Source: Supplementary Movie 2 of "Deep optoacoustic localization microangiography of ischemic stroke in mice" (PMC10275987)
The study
The authors image the mouse brain without surgery, through intact scalp and skull. Nanosecond laser pulses at 780 nm make absorbers emit ultrasound, which a spherical detector array turns into 3D images. They test dichloromethane droplets about 5 µm wide, loaded with the dye IR-780, as an injected contrast agent.

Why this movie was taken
To view the brain around the time of droplet injection. The mouse is probably a healthy, isoflurane-anaesthetised female athymic nude mouse; 100 µl of droplet emulsion is given intravenously. Orange is the optoacoustic image, mainly haemoglobin in blood. The second colour is the differential image, meaning signal that changes over time after the static background is filtered out; the caption calls it green, but it looks blue in the file. Two panels show maximum intensity projections of the same volume, apparently from above (left) and from the side (right). Imaging ran at 100 volumes per second; playback speed is not stated. The caption says the injection time is indicated. Scale bar 3 mm.

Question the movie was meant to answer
What, if anything, changes in the differential signal around injection, and where?

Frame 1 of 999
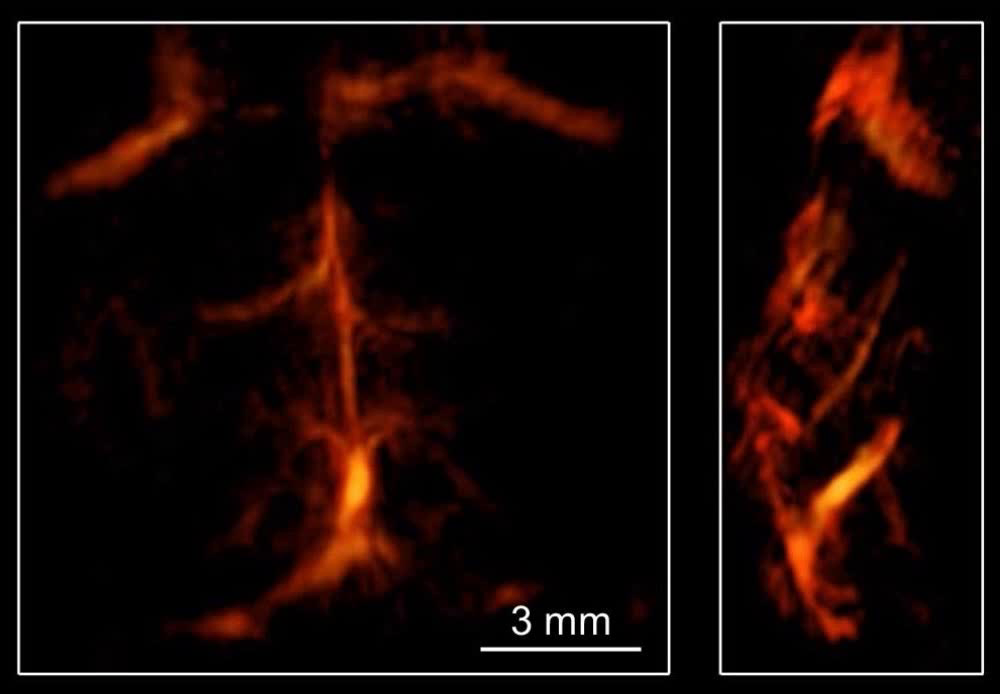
The system is the blood circulation of a living mouse head, imaged through intact scalp and skull. Arteries deliver blood to the brain, capillaries exchange oxygen and nutrients with the tissue, and cortical veins drain into large sinuses in the dura. Haemoglobin supplies the background contrast, so the largest blood-filled vessels dominate.

The midline line is not one vessel, because the side view separates it by depth. Its front part lies near the surface, receives side branches that are probably cortical veins, and is most likely the superior sagittal sinus. Its middle part is a thin oblique vessel that climbs about 1.6 mm toward the surface from front to back; it may be a midline artery, such as the azygos anterior cerebral artery that mice have (PMC9048085), or a deep vein. The strongly absorbing segment behind it also climbs from depth to a superficial fork, so it fits the straight sinus rising to the confluence and a transverse sinus. The broad vessels at the opposite end are harder to assign and may include extracranial ones. Capillaries are not resolved.

Densely packed red cells absorb almost steadily, so blood can look static while it flows. Droplets about 5 µm wide, close to red-cell size, should break that uniformity. After intravenous injection they would cross the heart and lungs before reaching the cerebral arteries.

The brain appears to be at baseline: no distinct differential signal or injection mark is visible. One frame cannot show flow or vessel health.

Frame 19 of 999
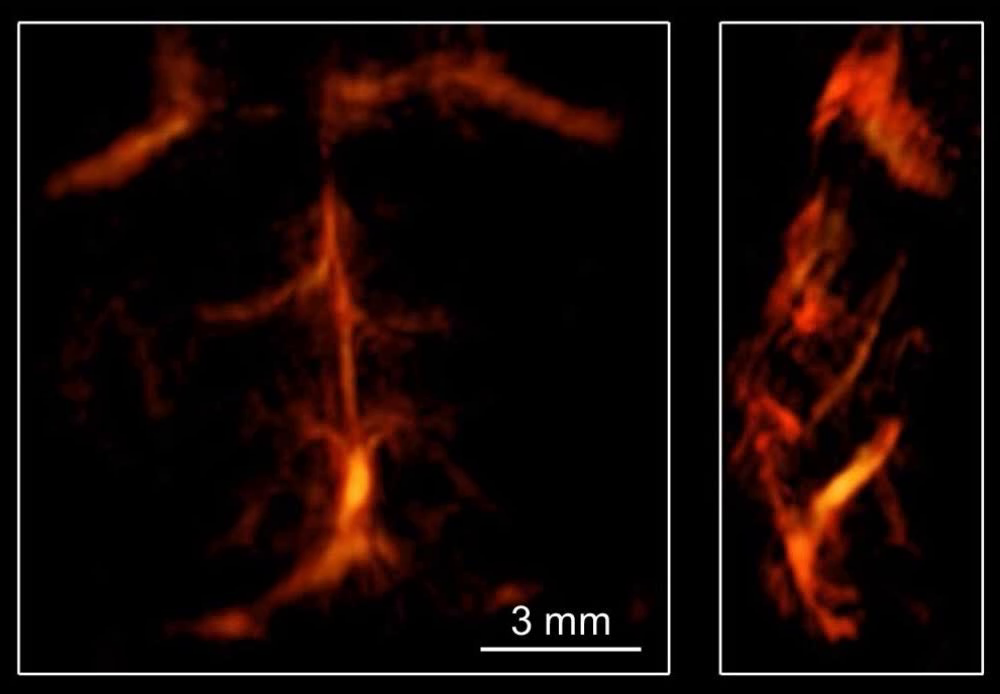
The brain stays at baseline, with no distinct differential signal or injection mark in either view, so nothing in the filtered image is yet moving strongly enough to be seen.

The haemoglobin map holds steady too, but this probably says little about the blood. If each frame is one volume, these 18 steps span about 0.2 s, around one or two heartbeats under isoflurane, and not even a heartbeat-scale flicker appears beyond image compression. The map is therefore most likely one fixed reference picture laid under the differential signal. It shows where the large vessels lie, but cannot report pulsation, dilution or flow.

The useful baseline is the empty differential image. Blood is presumably flowing throughout, yet densely packed red cells leave no trace after filtering, so a compact signal that later moves along a vessel would be hard to attribute to ordinary haemoglobin.

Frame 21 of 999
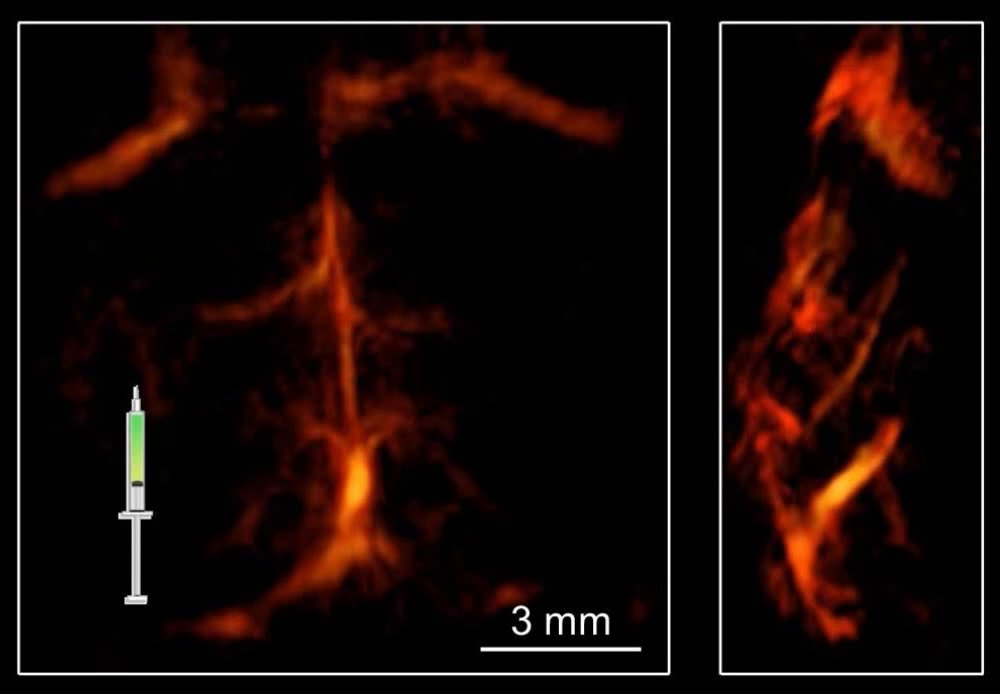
The injection begins here according to the syringe symbol, which is absent at frame 19 and drawn nearly full at frame 21. The brain has not visibly responded: no distinct differential signal appears in either view.

That fits the route. From a peripheral vein (the site is not given, probably the tail), droplets must pass through the right heart, the lung capillaries and the left heart before the carotid and vertebral arteries carry them to the brain. In mice this generally takes a second or more, far longer than two volumes at 100 per second. The lungs may also hold back or spread out the bolus, because droplets about 5 µm wide are close to capillary width.

The 100 µl dose is probably 5 to 7% of blood volume, so it should dilute haemoglobin only slightly, and the fixed haemoglobin map could not show that anyway. The symbol cannot tell whether any droplets have yet left the syringe.

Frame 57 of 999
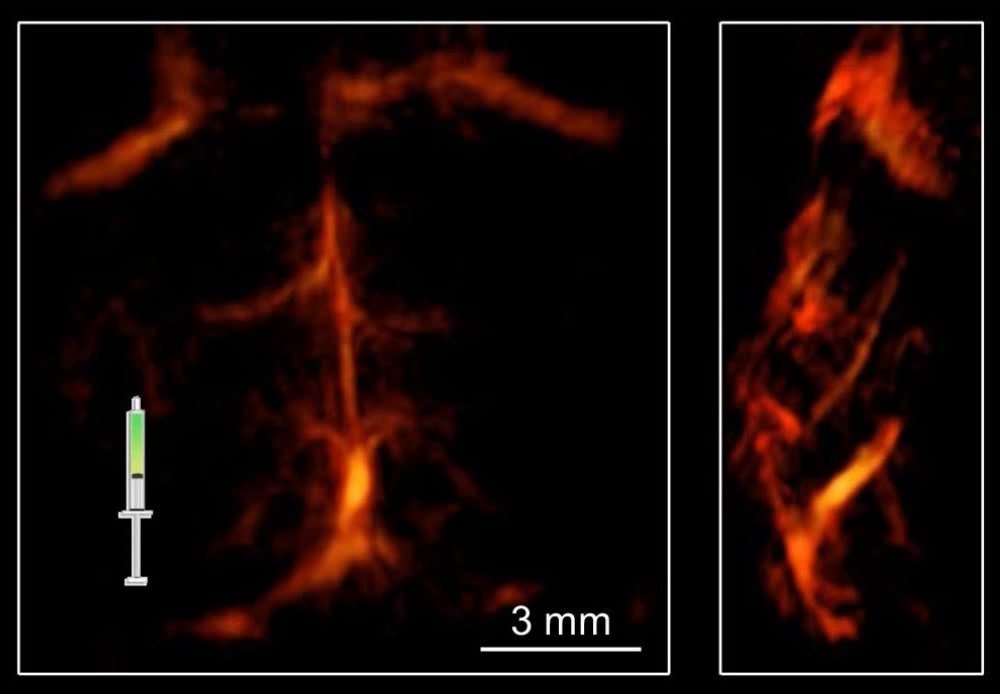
The brain's circulation has not yet responded to the injection: no distinct differential signal appears in either view. The only change is in the authors' syringe symbol, whose plunger has moved in slightly, so it depicts an injection in progress. The plunger moved in a single step about 20 frames after the symbol appeared, which looks schematic, and may not track the real injection.

If each frame is one volume, only about 0.4 s, roughly two to four heartbeats under isoflurane, has passed since the symbol appeared. Any droplets already injected are probably still in the veins, right heart or lungs.

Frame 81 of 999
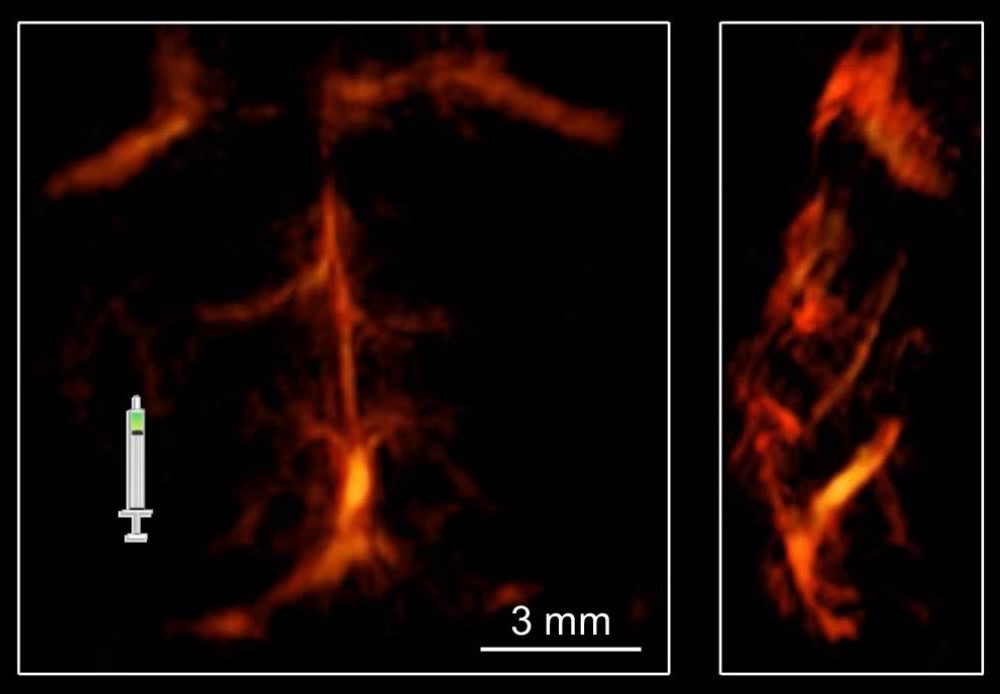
The cerebral vessels still show no sign of the droplets, even though the authors' syringe symbol is now mostly emptied: no distinct differential signal appears in either view. The droplets delivered so far have therefore probably not reached the brain in detectable numbers, and are more likely still in the systemic veins, heart or lungs.

The drawn timing should not be taken literally. At one volume per frame, about 0.6 s has passed since the symbol appeared, which is very fast for pushing most of 100 µl into a mouse vein. The plunger also moves in equal intervals of about 20 frames with pauses between, as a cartoon would, so the true start and rate of injection are unknown. Any transit time measured from the symbol will be approximate.

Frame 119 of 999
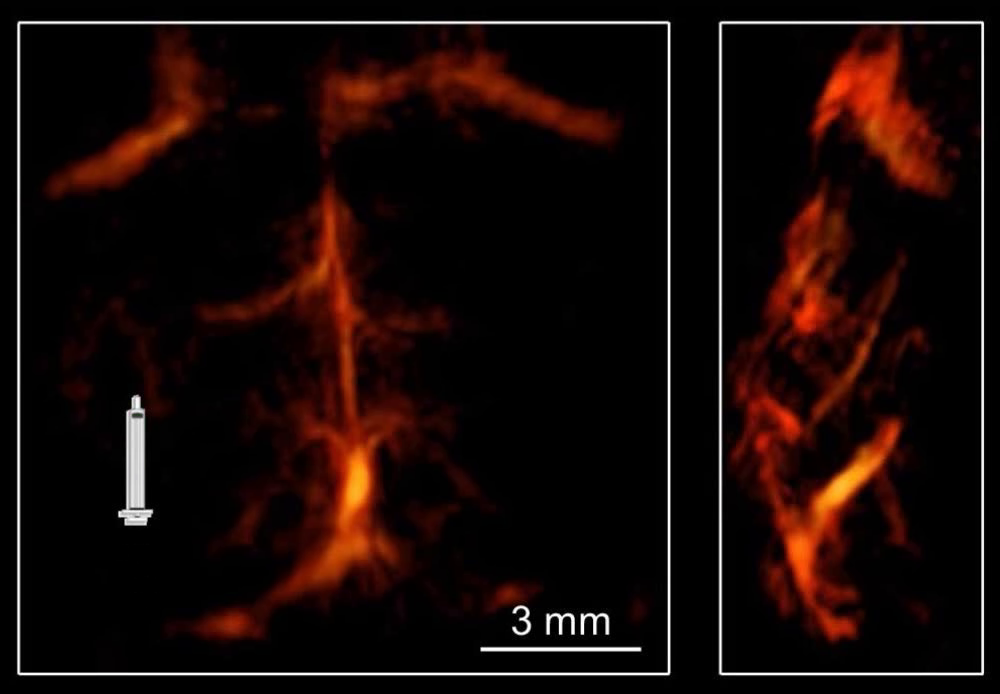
The droplet dose is now fully delivered according to the authors' syringe symbol, which is empty from about frame 100 and stays so. Yet the brain's vessels still show no distinct differential signal in either view. Most droplets are therefore probably still upstream, mixing with venous blood and crossing the heart and lungs.

If each frame is one volume, about 1 s has passed since the symbol appeared and 0.2 s or less since it was shown empty. A mouse's heart generally takes several seconds to pump its whole blood volume once, so a short silent delay is expected. Some droplets could already be in cerebral arteries but too few, too deep or too weakly absorbing to detect. The silence also shows that the drawn injection period itself brings no visible differential signal in the head, though the symbol may not match the real injection.

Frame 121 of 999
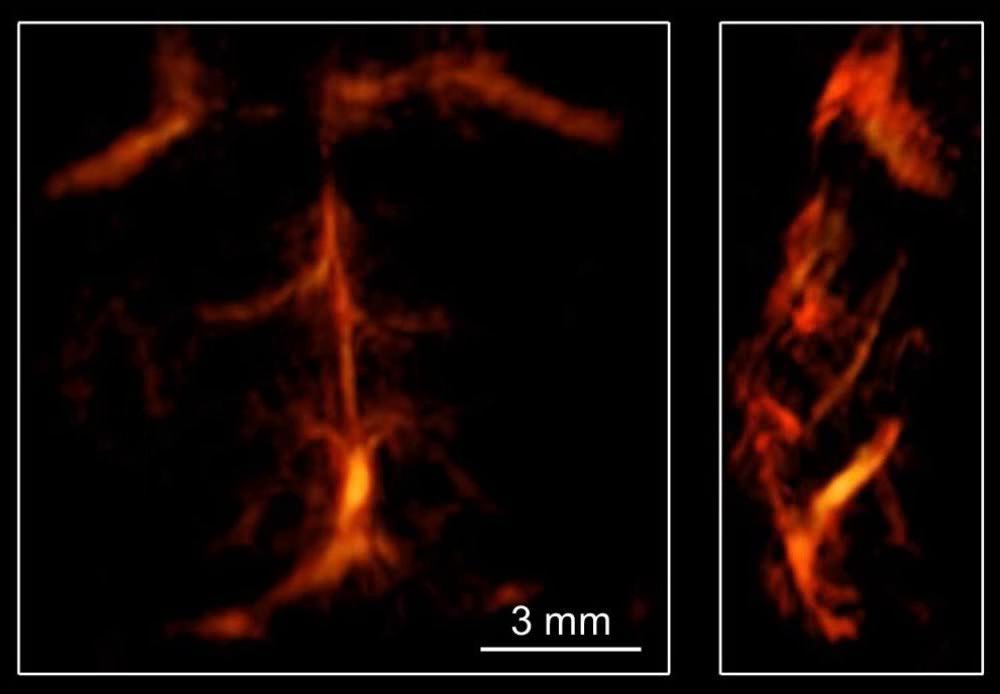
The brain's vessels remain in the silent interval between injection and any detectable arrival of droplets. The authors have removed the syringe symbol by frame 121, and neither view shows a distinct differential signal. Droplets already in the blood are probably still mostly between the injected vein and the cerebral arteries, or too sparse in the brain to detect.

The symbol was shown for about 100 frames, or 1 s if each frame is one volume, in five equal stages. Such a round duration suggests a nominal marker of the injection time, so any delay before a signal appears will give only a rough transit time from vein to brain.

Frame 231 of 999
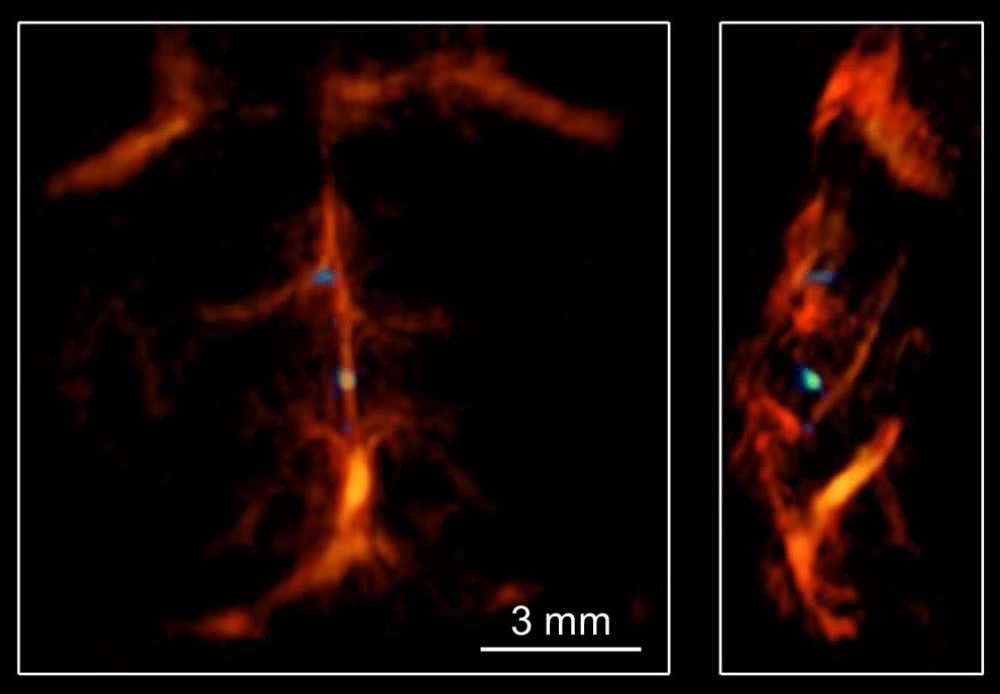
The first droplets are now crossing the brain, and their paths look arterial. Faint single flashes at 129, 163 and 183–187, two of them on the thin oblique midline vessel, may be the earliest. The first clear focus appears at 199, in the hemisphere with the faint lateral vessels. It travels about 0.8 mm toward the midline, slowing and fading by 205. A second appears at 203 in the midline, climbs about 1 mm toward the surface, runs outward into the other hemisphere by 209, then slows almost to a stop by 213.

A droplet that rises from depth, spreads outward and slows is doing what blood does in branching arteries, where each division shares the flow. Veins would gather toward the sinus instead. The midline droplet fits branches of the anterior cerebral artery, and the lateral one may come from the middle cerebral artery.

If each frame is one volume, the focus at 199 comes about 1.8 s after the symbol appeared, plausible for passage through heart and lungs. By 231 a strong midline focus and a weaker one near the front branch point match in both views. Each is far wider than 5 µm, so its size is imaging blur, and isolated points suggest sparse droplets or clusters rather than a dye front.

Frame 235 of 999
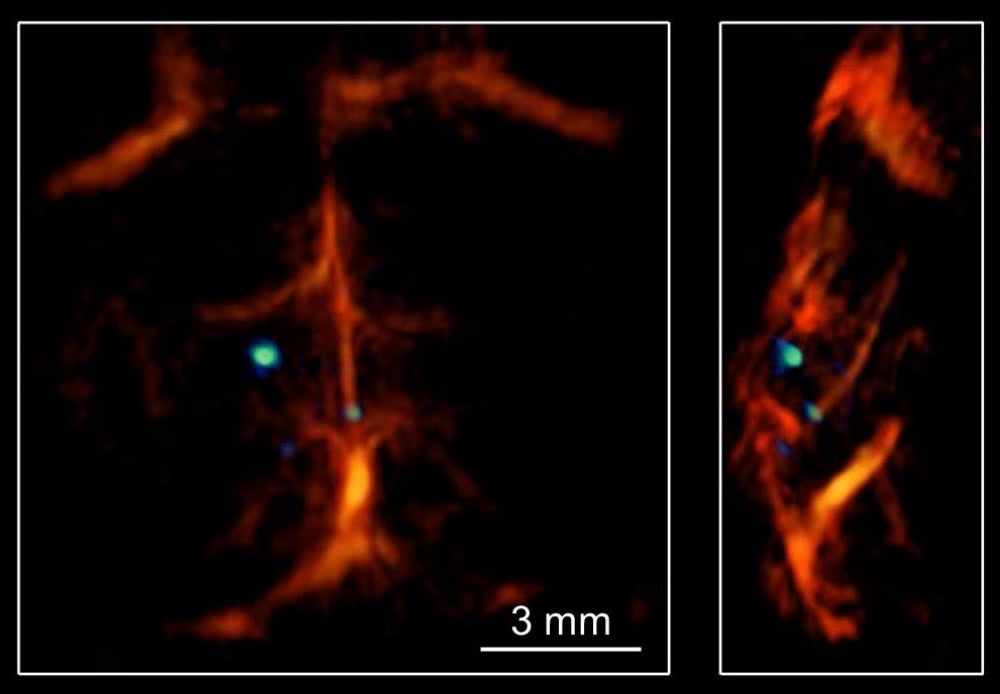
Droplets are now being carried from the midline into one hemisphere. The strong midline focus of 231 is probably the strong one beside the midline at 233, about 1 mm away, slightly more superficial and of similar brightness. By 235 it lies another 0.6 mm outward. A fainter droplet nearer the presumed confluence also shifts about 0.5 mm outward. Both keep nearly constant depth in this last step, as expected in arteries running over the cortical surface.

If each frame is one volume, these last steps are 25–30 mm/s. Pial arterioles in mice reach 49 mm/s and are faster than venules (PMC9191662), so speed and direction both favour arterial supply. Different droplets appearing in turn could mimic one step, but less easily two steps in line.

The strong focus crosses tissue where haemoglobin shows no clear vessel, so droplets probably reveal branches too small for the background image. A new midline focus at 235 lies on the thin oblique vessel near its back end, so that vessel probably also carries droplets.

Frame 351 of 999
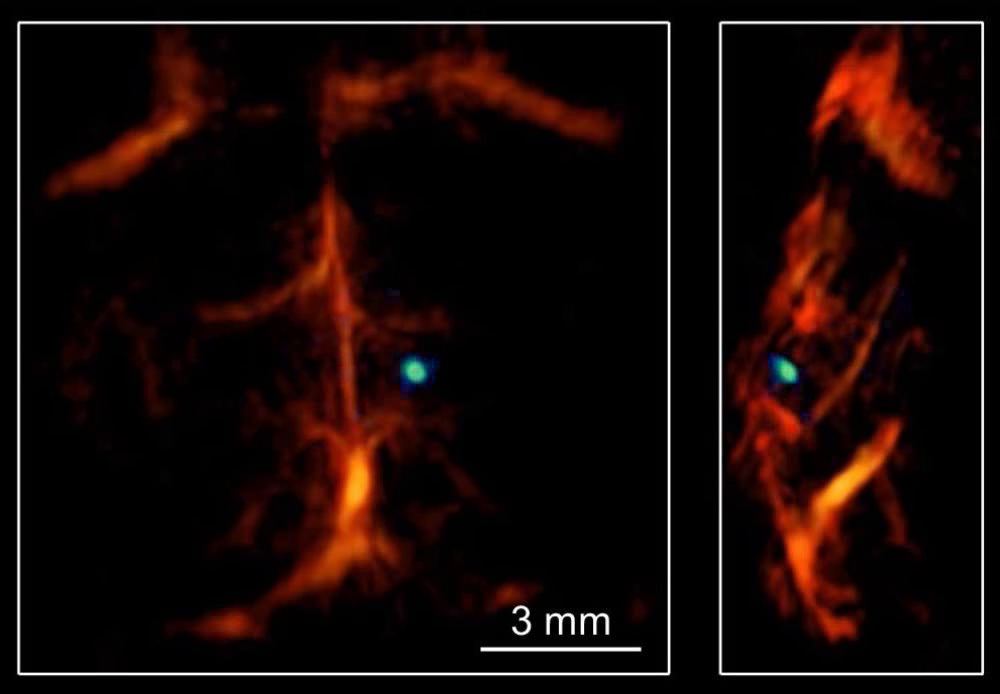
Arterial droplets now show where they go next: into the cortex. The strong droplet of 235 stops moving outward by 239, then between 237 and 245 sinks about 0.65 mm while shifting only about 0.2 mm sideways, dimming as it goes. This is the path expected of a penetrating arteriole, which leaves a surface artery and dives into the tissue; at one volume per frame it moves near 8 mm/s, slower than before. Leaving the focus or deeper light loss could explain the dimming.

Passages then come singly, with nearly empty gaps at 255–261, 287–297 and 319–327. A droplet at 301–309 repeats the outward route of 233–235, so real vessels guide them. At 271–273 another moves through lateral cortex of the same hemisphere. The midline foci at 253 and 275 differ in depth and have other droplets between them, so they are not one slow droplet.

From 347 to 351 a droplet leaves the midline near the back of the thin oblique vessel, rises, and runs into the other hemisphere, where it is strong about 1.2 mm from the midline. The two hemispheres therefore have roughly paired branches from a midline supply.

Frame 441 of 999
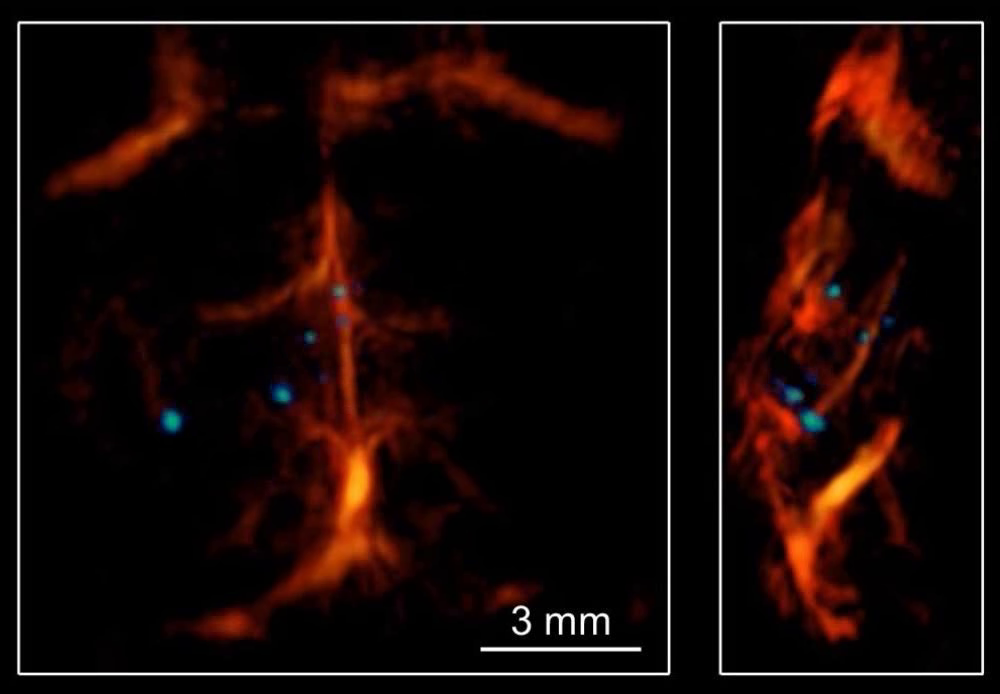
More droplets now cross the brain at once, and they trace two arterial supplies. Up to six or seven foci appear together at 389–409 and again at 439, probably a denser part of the dose, with some early droplets perhaps recirculating.

From the midline, droplets run outward: one from 429 to 441 leaves the midline, spreads about 1 mm sideways and slows. At the far side of the hemisphere with the faint lateral vessels, the direction is opposite. At 389–395, 423–431 and from 439, separate droplets enter about 3.6 mm from the midline, move backward and toward it while rising with the brain's curved surface, and the first two slow near 3 mm from the midline. That suits middle cerebral artery branches, while the medial set suits the anterior cerebral artery. In mice the pial branches of these two arteries meet along a watershed line (PMC10621965), which this convergence may mark.

The lateral foci at 425 and 441 lie almost together but are two different droplets on one route, since the first ran on and stopped by 431. Each early step is about 0.8 mm, near 40 mm/s at one volume per frame. At 441 two midline foci differ in depth, so several vessels overlap there.

